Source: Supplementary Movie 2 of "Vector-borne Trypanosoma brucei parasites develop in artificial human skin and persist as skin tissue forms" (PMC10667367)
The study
The authors build a human skin equivalent (primary dermal fibroblasts in compressed collagen, topped by keratinocytes), let infected tsetse flies bite it so that parasites are deposited in the dermal layer, and follow the parasites there over several days.

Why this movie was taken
It shows the tracking of single parasites in the skin equivalents. The parasites are the pleomorphic strain EATRO 1125 AnTat 1.1, expressing tdTomato in all life cycle stages; the signal is shown in grey/white. Three panels, left to right, are labelled 1, 24 and 72 h post-infection (hpi). Fluorescence stereomicroscope, 5 min recordings at 4 frames per second; playback is 20x real speed and no clock is printed. Tracks were made in Imaris; coloured lines are tracks, with the colour bar giving speed from 0 (blue) to 10 µm/s (red). Scale bars 100 µm.

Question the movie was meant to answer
How do individual trypanosomes move in the skin equivalent, and does their swimming speed differ between the three times after infection?

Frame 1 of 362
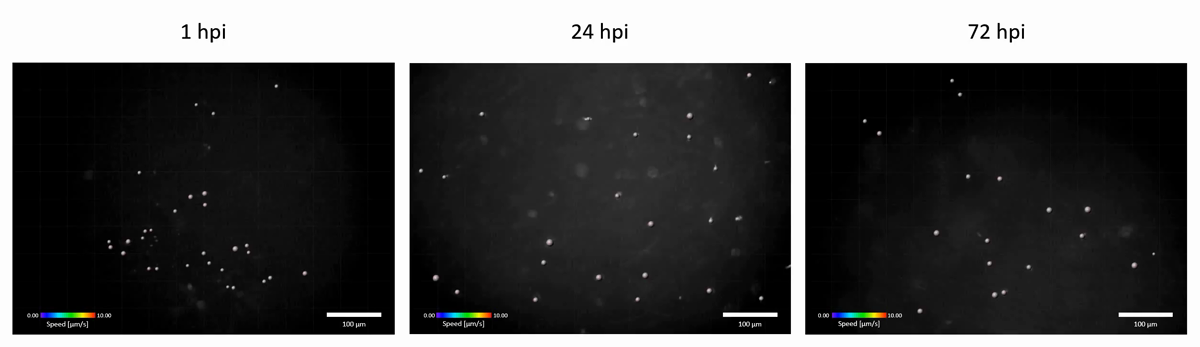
Each bright point is a trypanosome in the dermal layer of the skin equivalent, a compressed collagen mesh populated by fibroblasts. The tsetse bite deposits metacyclic forms, which are known from other work to be cell-cycle arrested and coated with variant surface glycoprotein; in the mammalian host they develop into proliferating bloodstream-type forms. A trypanosome swims with a flagellum attached along its body. Waves usually run from the flagellar tip toward the base and pull the cell forward tip first, while reversed beats help it back up or turn. In collagen, fibres can give the cell purchase or trap it, so speed should reflect both flagellar activity and local pore structure. The experiment asks whether swimming changes as the parasites adapt to skin.

At this starting moment, parasites at 1 hpi are mostly grouped in one part of the field, probably near where the fly's proboscis released them. Those at 24 and 72 hpi are more dispersed, suggesting migration, though these may be different fields or bites. One 24 hpi parasite shows an elongated, irregular body; the round beads are tracking markers rather than cell shape. Faint blurred patches are probably parasites at other depths. No tracks exist yet, so speed cannot be judged.

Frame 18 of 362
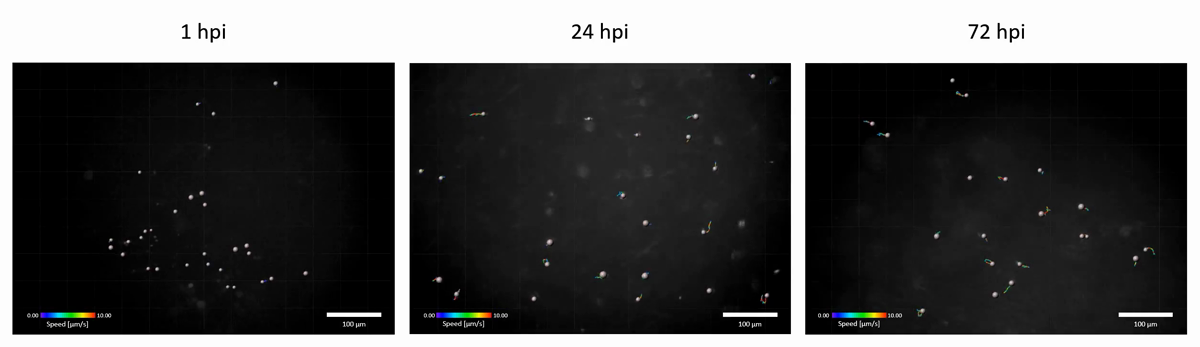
The parasites already differ in how far they travel. Over roughly 14 s (estimated from playback rate), the 1 hpi cells mostly hold their places, shifting a few micrometres with almost no track, while many at 24 and 72 hpi move about 10 to 25 µm. Their flagella are probably beating in both states, though the beat is not resolved here. The newly deposited metacyclics may be less active or held by the collagen, whereas the later parasites may have changed their beating as they developed or found more passable pores.

Movement also varies within each time point. One 24 hpi parasite swims down a short curved path with a fast segment, another turns back and forth in one spot at low speed, and the elongated one stays anchored. Several 72 hpi tracks bend or carry brief high speeds over little net distance, suggesting bursts interrupted by obstacles or beat reversals.

One small, soft-edged patch at 24 hpi travels about 30 µm and another drifts roughly 10 µm, so at least some of them are probably parasites swimming above or below the focal plane, untracked. Other patches, including those at 1 and 72 hpi, stay put and could be trapped parasites or fluorescence from matrix or fibroblasts.

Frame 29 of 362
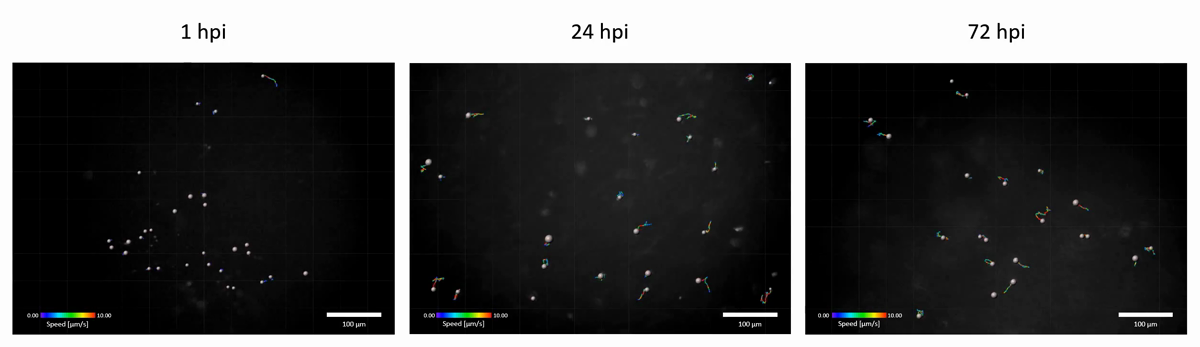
Some trypanosomes now switch from holding position to swimming, so stalling in the matrix is reversible. Over roughly 9 s, one 1 hpi parasite away from the main group breaks loose and swims about 25 µm along a curved path. It starts slowly and then covers about 12 µm in 1.3 s at its fastest, near 9 µm/s, while nearly all its neighbours stay put. Newly deposited parasites can therefore swim as fast as the later ones, if only briefly, which makes local trapping or differences between cells likelier than a general lack of motility.

At 24 hpi, two parasites reverse and travel back close to their earlier paths, suggesting that they reuse the same passage between collagen fibres. They may have reversed the flagellar beat or turned around; body orientation is not resolved. Another shuffles slowly, then makes a fast run of about 20 µm, probably after freeing itself or finding an opening. The elongated cell remains anchored.

The 72 hpi parasites also mix short fast runs with local turning, so fast swimming does not yet carry them far.

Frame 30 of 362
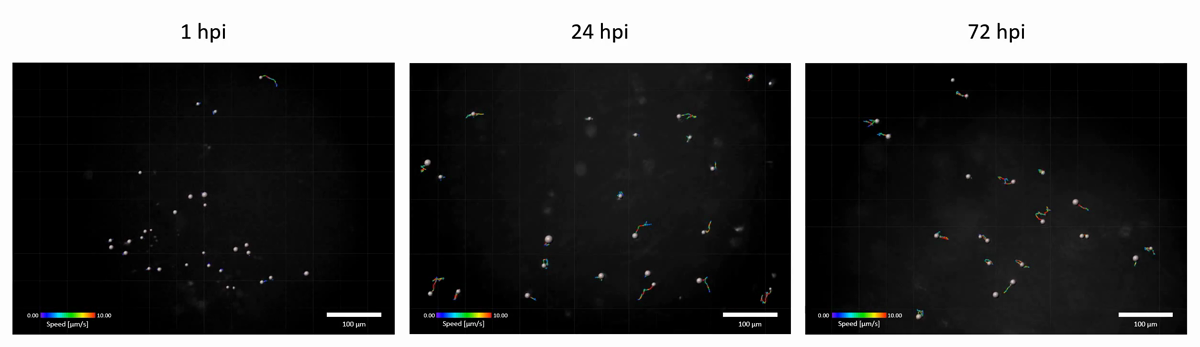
The 24 and 72 hpi parasites keep making brief fast bursts, while almost all the 1 hpi cells stay where they are. In about 1.3 s (estimated from playback rate and the spacing of distinct images), the 24 hpi parasite that had freed itself extends its run by about 8 µm, roughly 6 µm/s. It bends away from its first heading, probably because collagen fibres steer it into a side passage. The slow turner nearby shifts only a few micrometres back into its own tangled track, and the elongated cell stays anchored, so parasites only tens of micrometres apart behave very differently.

At 72 hpi one parasite makes a fast dash of 10 to 15 µm, and at least one other goes back over its recent path. Such abrupt reversals fit a flagellar beat switch or a rebound from an obstacle, but body orientation is unresolved. The contrast with 1 hpi persists, though one interval cannot separate parasite activity from local trapping.

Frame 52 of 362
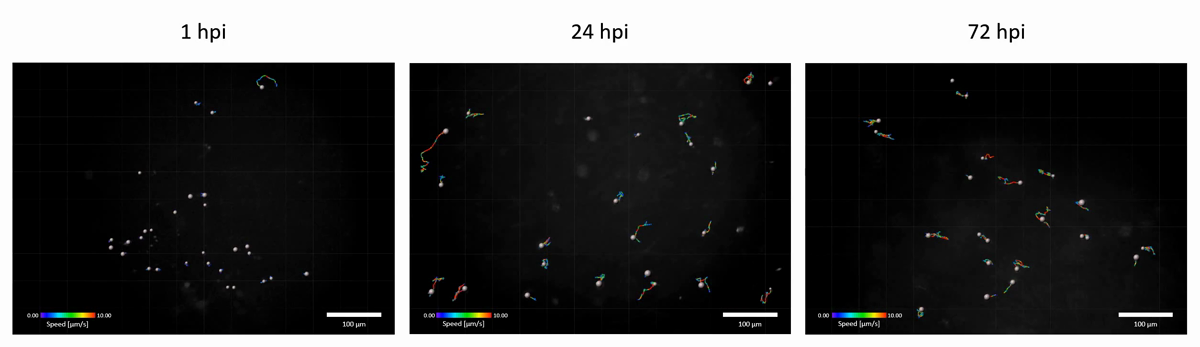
The 24 hpi parasites can turn local searching into real travel. One that had been winding in place near the edge of the field breaks out midway through this interval and swims about 50 µm in roughly 6 s (estimated from playback rate), near the top of the speed scale, before slowing. It probably found an open channel between collagen fibres; a sudden change in flagellar beating could also have released it.

At 72 hpi, fast swimming still gives little net progress. The central parasite extends its path, then doubles back, and another shuttles along one narrow line. The earlier fast dasher stalls at the end of its run, suggesting an obstacle or a pause in propulsion. A new fast track probably marks a parasite entering focus.

The lone 1 hpi swimmer bends back in an arc while its neighbours remain nearly fixed, so its motility is still an exception among the newly deposited cells.

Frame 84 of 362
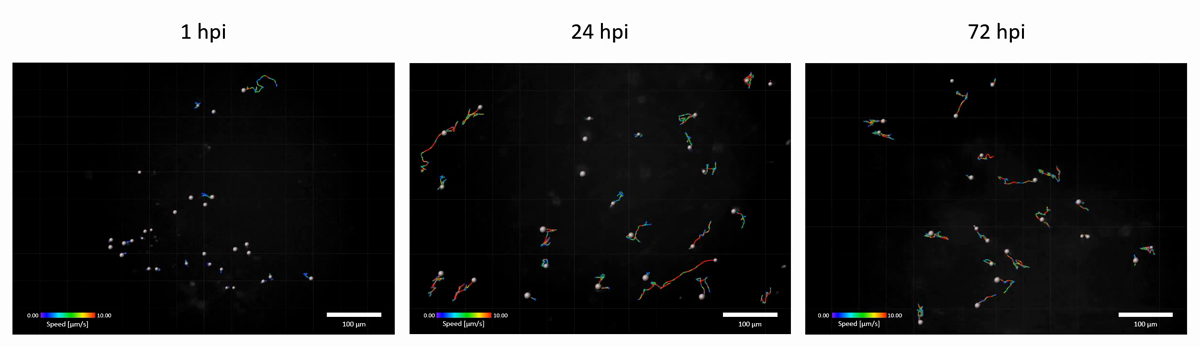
At 24 hpi some parasites can sustain forward swimming across the matrix. One near the field edge first moves locally, then swims roughly 100 µm along a nearly straight path, mostly near the top of the speed scale. It covers much of this in the last 10 to 15 s (estimated from playback rate), so both persistent tip-led beating and an open passage between collagen fibres are probably needed. Another dashes about 30 µm, then shuttles over the last few micrometres, as if it had reached an obstruction. The parasite that broke out earlier pushes some 15 µm further and comes back, as if the way ahead had closed.

At 72 hpi, one parasite makes a fast run of about 40 µm, so fast swimming there can also yield real progress, which tempers my earlier note.

The lone 1 hpi swimmer travels another 30 µm or so. Two of its neighbours slip 12 to 15 µm at low speed and the rest only jitter, so slow movement is possible within the group too.

Two blurred patches at 24 hpi are now marked as spots. One had drifted a little and the other had stayed put, so tracking alone does not establish both as parasites.

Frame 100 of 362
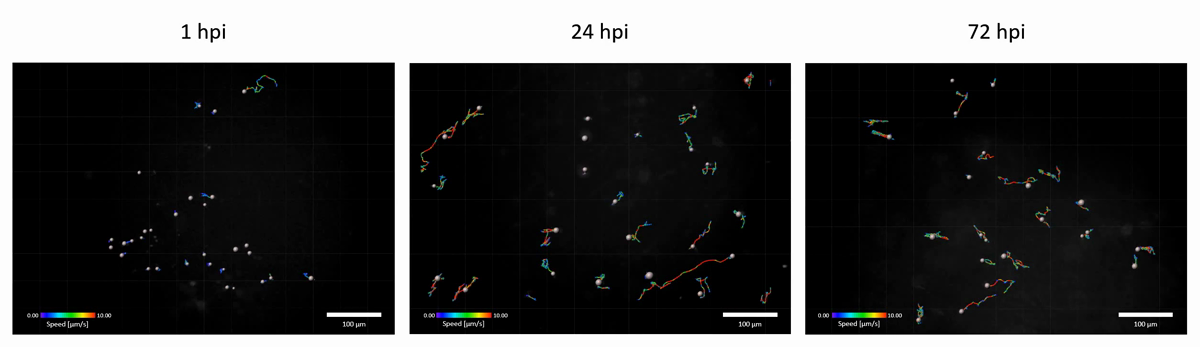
Parasites at 72 hpi advance in a stop-and-go pattern, alternating bouts of propulsion with pauses or reorientation. Over roughly 13 s (estimated from playback rate), one holds still, runs about 20 µm, stops, then adds another 10 µm or so. A neighbour sits almost motionless until the last few seconds, then dashes about 20 µm near the top of the speed scale. The flagellum may keep beating during such pauses while collagen blocks the body, with release coming when the cell shifts or reverses its beat; the beat itself is unresolved. The central parasite hooks into a tight loop and leaves its former line, so it can find a new path as well as retrace an old one.

At 24 hpi, the long-distance runner adds nearly 30 µm, mostly early, then nearly stalls, so its persistent swimming was also a bout.

The lone 1 hpi swimmer stays paused and its neighbours barely shift, leaving almost no travel among newly deposited parasites in this interval.

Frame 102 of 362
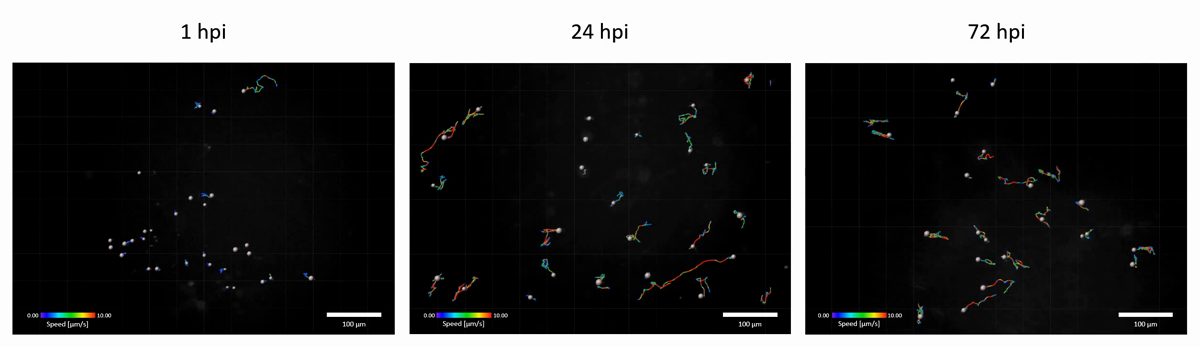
The 72 hpi parasites are both reversing and advancing, so their pauses often end in a change of direction. Over about 1.6 s (estimated from playback rate), the stop-and-go swimmer slips back roughly 4 µm along its own path. This suggests it stopped at an obstacle, then reversed its beat or rebounded from the fibres. Its neighbour extends its late dash by about 8 µm, and another parasite leaves its small loop and swims a similar distance in a new direction at moderate speed.

The central parasite doubles back about 5 µm from its loop, and a previously quiet cell returns to its start. Such small retreats probably let a trypanosome test another gap in the collagen, although body orientation is not resolved.

The 24 hpi long-distance runner stays stalled, and the 1 hpi cells, including the lone swimmer, hardly move. This is too short an interval to compare speeds between time points.

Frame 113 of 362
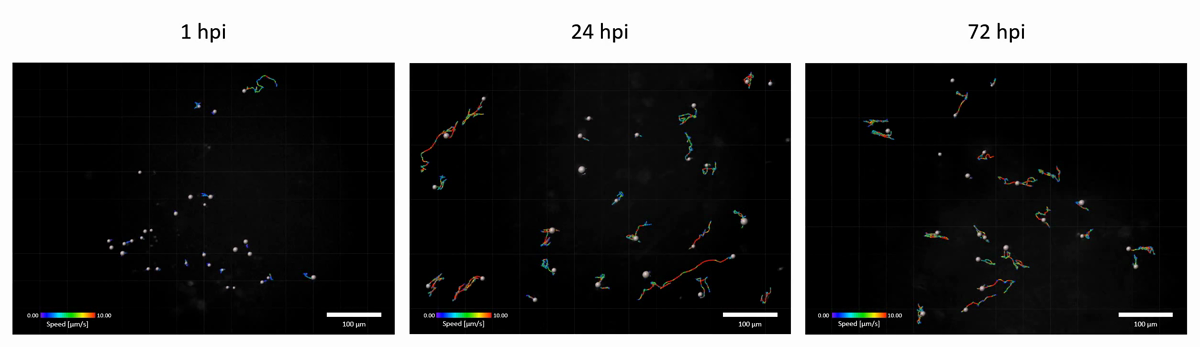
Parasites at 24 hpi are using reversal both to search locally and to regain open routes. Over about 9 s (estimated from playback rate), one shuttler backs roughly 20 µm along its fast straight segment, then returns part of the way, as if confined to a narrow collagen passage. Another swims back along its path and beyond its former end, adding a late, fast dash, while a third extends its branched track by about 20 µm before stopping. At 72 hpi, the central parasite likewise retreats about 20 µm along its earlier route. Beat reversal or whole-cell turning could explain these returns, since body orientation is unresolved.

One spot on a blurred 24 hpi patch shifts nearly 10 µm late on, which makes an out-of-focus parasite more plausible, although a drifting spot fit could do the same.

The 24 hpi long-distance runner remains stalled, and the 1 hpi cells, including the lone swimmer, still gain almost no distance.

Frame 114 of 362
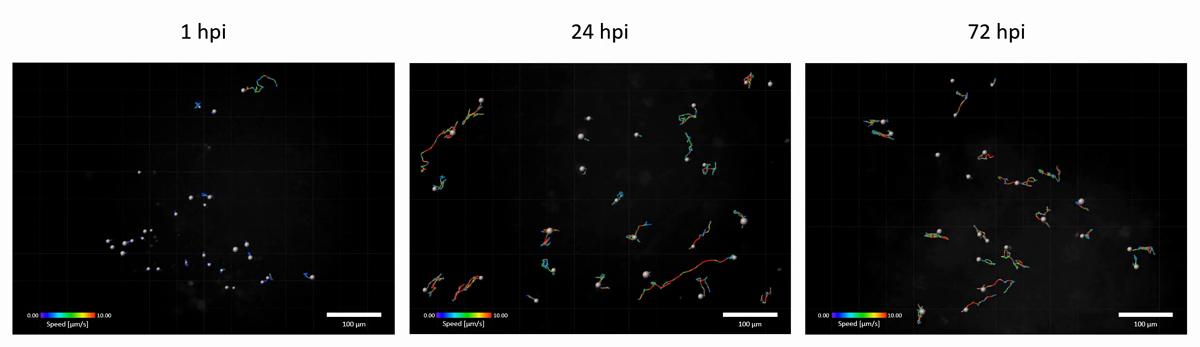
Over about 1.3 s (estimated from playback rate and the spacing of distinct images), most parasites hold position, and those that move differ sharply from their neighbours. At 24 hpi the cell that broke out early in the recording darts about 13 µm across matrix it has already explored, near 10 µm/s, after a long spell of local searching. Another at the field edge advances several micrometres on a new heading, and the shuttler moves about 5 µm back along its fast straight segment, which supports a confined passage that it uses in both directions.

At 72 hpi, one of two closely spaced trypanosomes pulls about 7 µm away from its neighbour along its own earlier path, close to the top of the speed scale, while the neighbour stays still. Two parasites so near each other probably meet similar collagen, so the difference points to each cell's own beating or to a very local snag.

The 24 hpi long-distance runner remains stalled, and the 1 hpi cells do not measurably move. An interval this short says little about average speed.

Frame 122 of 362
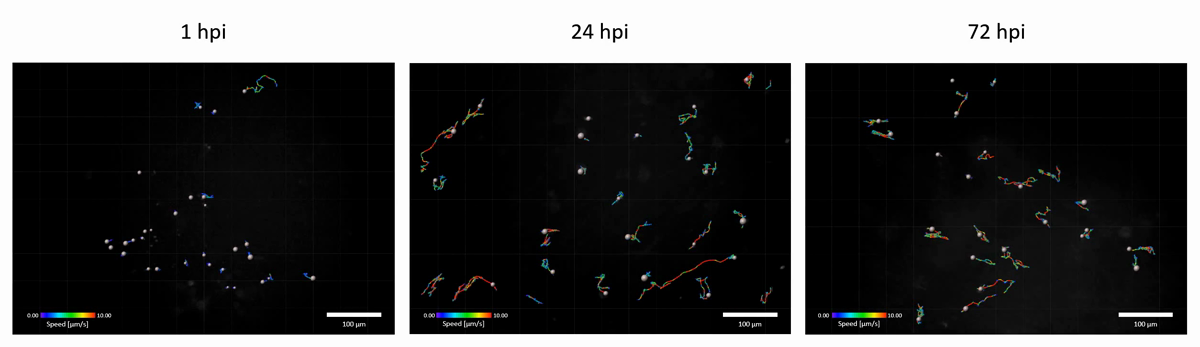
Parasites at 24 hpi keep converting local back-and-forth movement into short breakouts. Over about 6.5 s (estimated from playback rate), one near the field edge bursts some 30 µm beyond the end of its fast track, mostly within about 2 s, then slips back several micrometres. A channel in the collagen probably opened ahead of it and then narrowed or ended. Another stays nearly still until the final second, then dashes roughly 12 µm onto a new branch.

A third shuttles along one line, reversing several times over up to 20 µm, which fits repeated beat switching in a confined passage, although body orientation is unresolved.

Two 24 hpi tracks lose their parasite, probably because the cells left the focal plane or field, so in-plane tracks can miss travel in depth.

Parasites at 72 hpi make only small shifts. At 1 hpi one cell in the group slips slowly, perhaps 10 µm, showing that the lone swimmer is not the only one able to move.

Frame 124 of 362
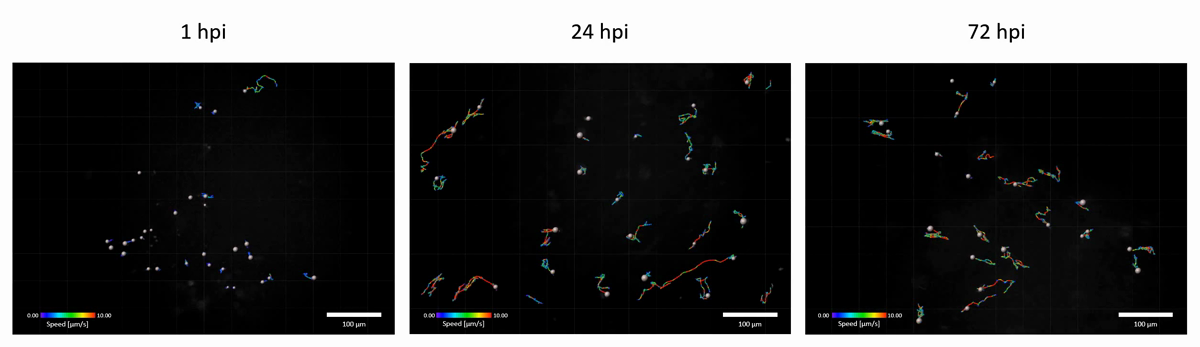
Over about 1.6 s (estimated from playback rate), parasites at 24 and 72 hpi mostly reuse matrix they have already crossed. The central 72 hpi trypanosome resumes after its small shifts and retreats about 10 µm along its earlier route. Another swims about 7 µm back toward the end of its track, while most others, including the close pair, barely move. Returning along a known path probably costs a cell less than pushing into unopened collagen, but flagellar reversal and whole-cell turning remain indistinguishable here.

One 72 hpi parasite loses its marker, probably because it left the focal plane. As at 24 hpi, its movement in depth would be missed.

At 24 hpi, one shuttler appears to cross back over its short line by up to 20 µm, which keeps a confined passage plausible. The long-distance runner stays stalled, and the 1 hpi cells gain no clear distance.

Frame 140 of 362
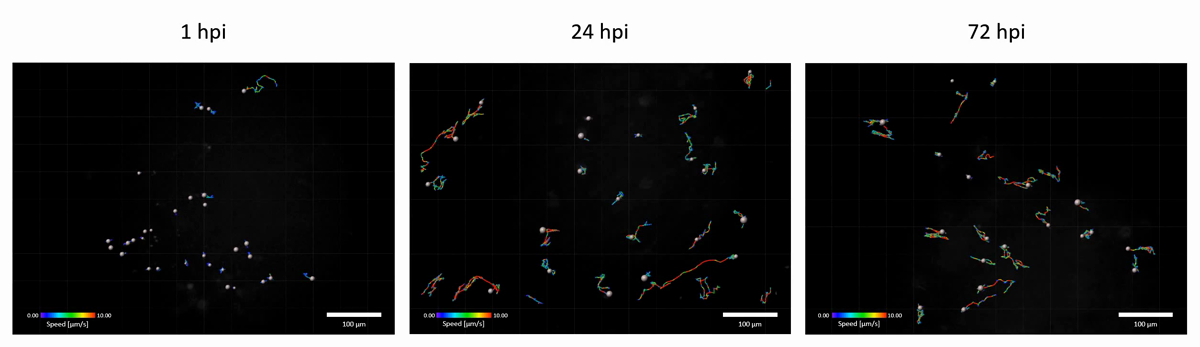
At 24 hpi some parasites shuttle within space they have already opened while others keep probing beyond it. Over about 13 s (estimated from playback rate), one holds at one end of its short fast line, then runs back about 25 µm within roughly 4 s and stops at the other end. Stops at both ends suggest collagen barriers, although a pause in flagellar propulsion would look similar. Another zigzags some 20 to 25 µm into new matrix and then loses its marker, and the cell that broke out early in the recording pushes about 17 µm off its old track. One near the end of a long fast track stays by its stopping point until a late, fast retreat of 10 to 15 µm.

At 72 hpi, the central trypanosome and two others appear to move about 20 µm along or close to their earlier paths. Another extends its fast track and then loses its marker, by leaving focus or because the fluorescence is fading.

At 1 hpi, one cell creeps about 10 µm toward a neighbour, so slow movement is not confined to the lone swimmer, which stays paused.

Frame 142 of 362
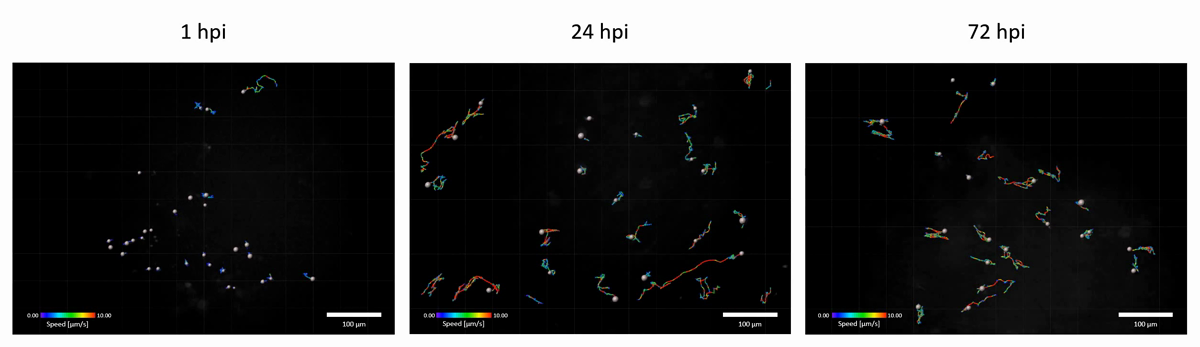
After long pauses, trypanosomes at 24 hpi break forward into new matrix. Within about 1.3 s (estimated from playback rate and the spacing of distinct images), the long-distance runner, which had been nearly stalled at the end of its path, pushes about 13 µm beyond it, near the top of the speed scale. Another cell lower in the field extends its track by about 15 µm just as abruptly. Such sudden release fits a body slipping past a collagen snag, or a flagellum that resumes effective forward beating.

At 72 hpi the movement is mostly back over ground just covered. The central parasite, which had retreated, swims roughly 14 µm back to its loop near the top of the speed scale, so neither direction seems closed to it. A parasite lower in the field, stopped near the far end of its fast run, backs about 10 µm along the same track, which fits a dead end in the collagen followed by a beat reversal. Others shift by a few micrometres, and in the close pair one moves while its neighbour stays still, again pointing to differences between the cells or very local snags.

The 1 hpi parasites gain no clear distance.

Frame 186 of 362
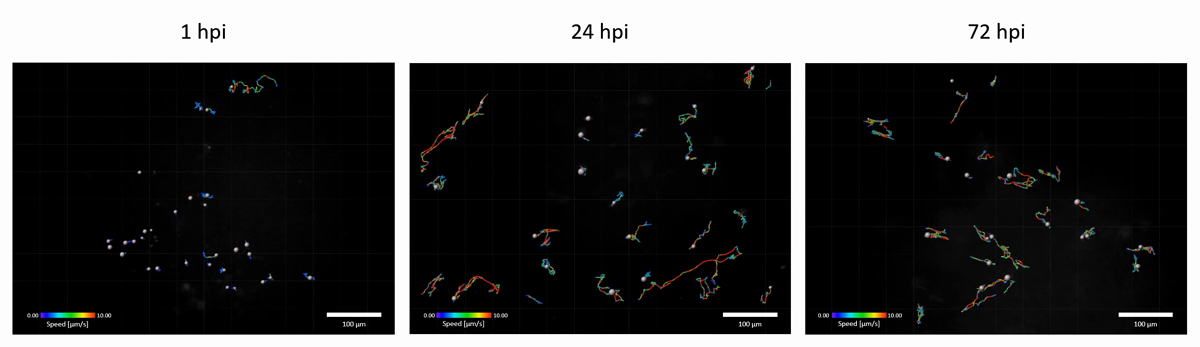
Trypanosomes at 24 hpi show that long fast runs can be reversed and redirected. Within about 12 s (estimated from playback rate), the long-distance runner turns at the far end and swims back some 45 µm on a line beside its outward path, at about 6 µm/s. It then crosses that path and leaves it through a side branch of about 40 µm, where its marker is lost. Another returns roughly 65 µm beside its earlier fast track before losing its marker too. Their stops were therefore temporary, and an old path does not bind the cell: it can take a new opening on the way back. Whether they reversed the beat or turned around is unresolved.

At 72 hpi, parasites gain new ground as well. The central one leaves its loop and swims about 40 µm beside its old line, then lingers. Two in the lower field advance some 45 to 50 µm each at only 1 to 2 µm/s on average, one over its former path and the other onto a new branch leading into the space just vacated. Both may be following the same collagen grain.

The lone 1 hpi swimmer resumes after its long pause, with brief fast segments and about 25 µm gained. A second cell, inside the main group, also frees itself and moves about 23 µm, reaching about 7 µm/s, so the capacity to swim is not unique to one newly deposited parasite. Most others stay fixed.

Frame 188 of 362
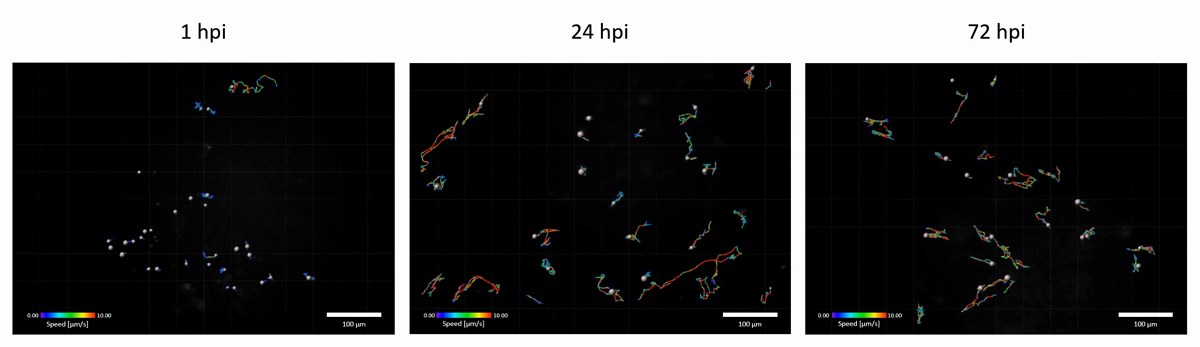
Most trypanosomes hold position over this short interval of about 1.3 s (estimated from playback rate and the spacing of distinct images), and the few that move do so at moderate speed within space already explored. At 72 hpi, a parasite with a looped track swims about 5 µm back toward the end of its earlier path, roughly 3 µm/s. The two lower-field cells that had just advanced stay where they stopped to within a couple of micrometres, as do the central parasite and the close pair, so a run is followed by a pause rather than by steady swimming.

Another 72 hpi parasite regains its marker beside its old track. It may have returned to focus, or its dimming fluorescence may sit at the limit of detection, so gaps in tracking cannot be read as movement in depth alone.

The 1 hpi parasites show no clear travel. The two 24 hpi cells that made the long return runs carry no marker now, so whether they still swim cannot be seen.

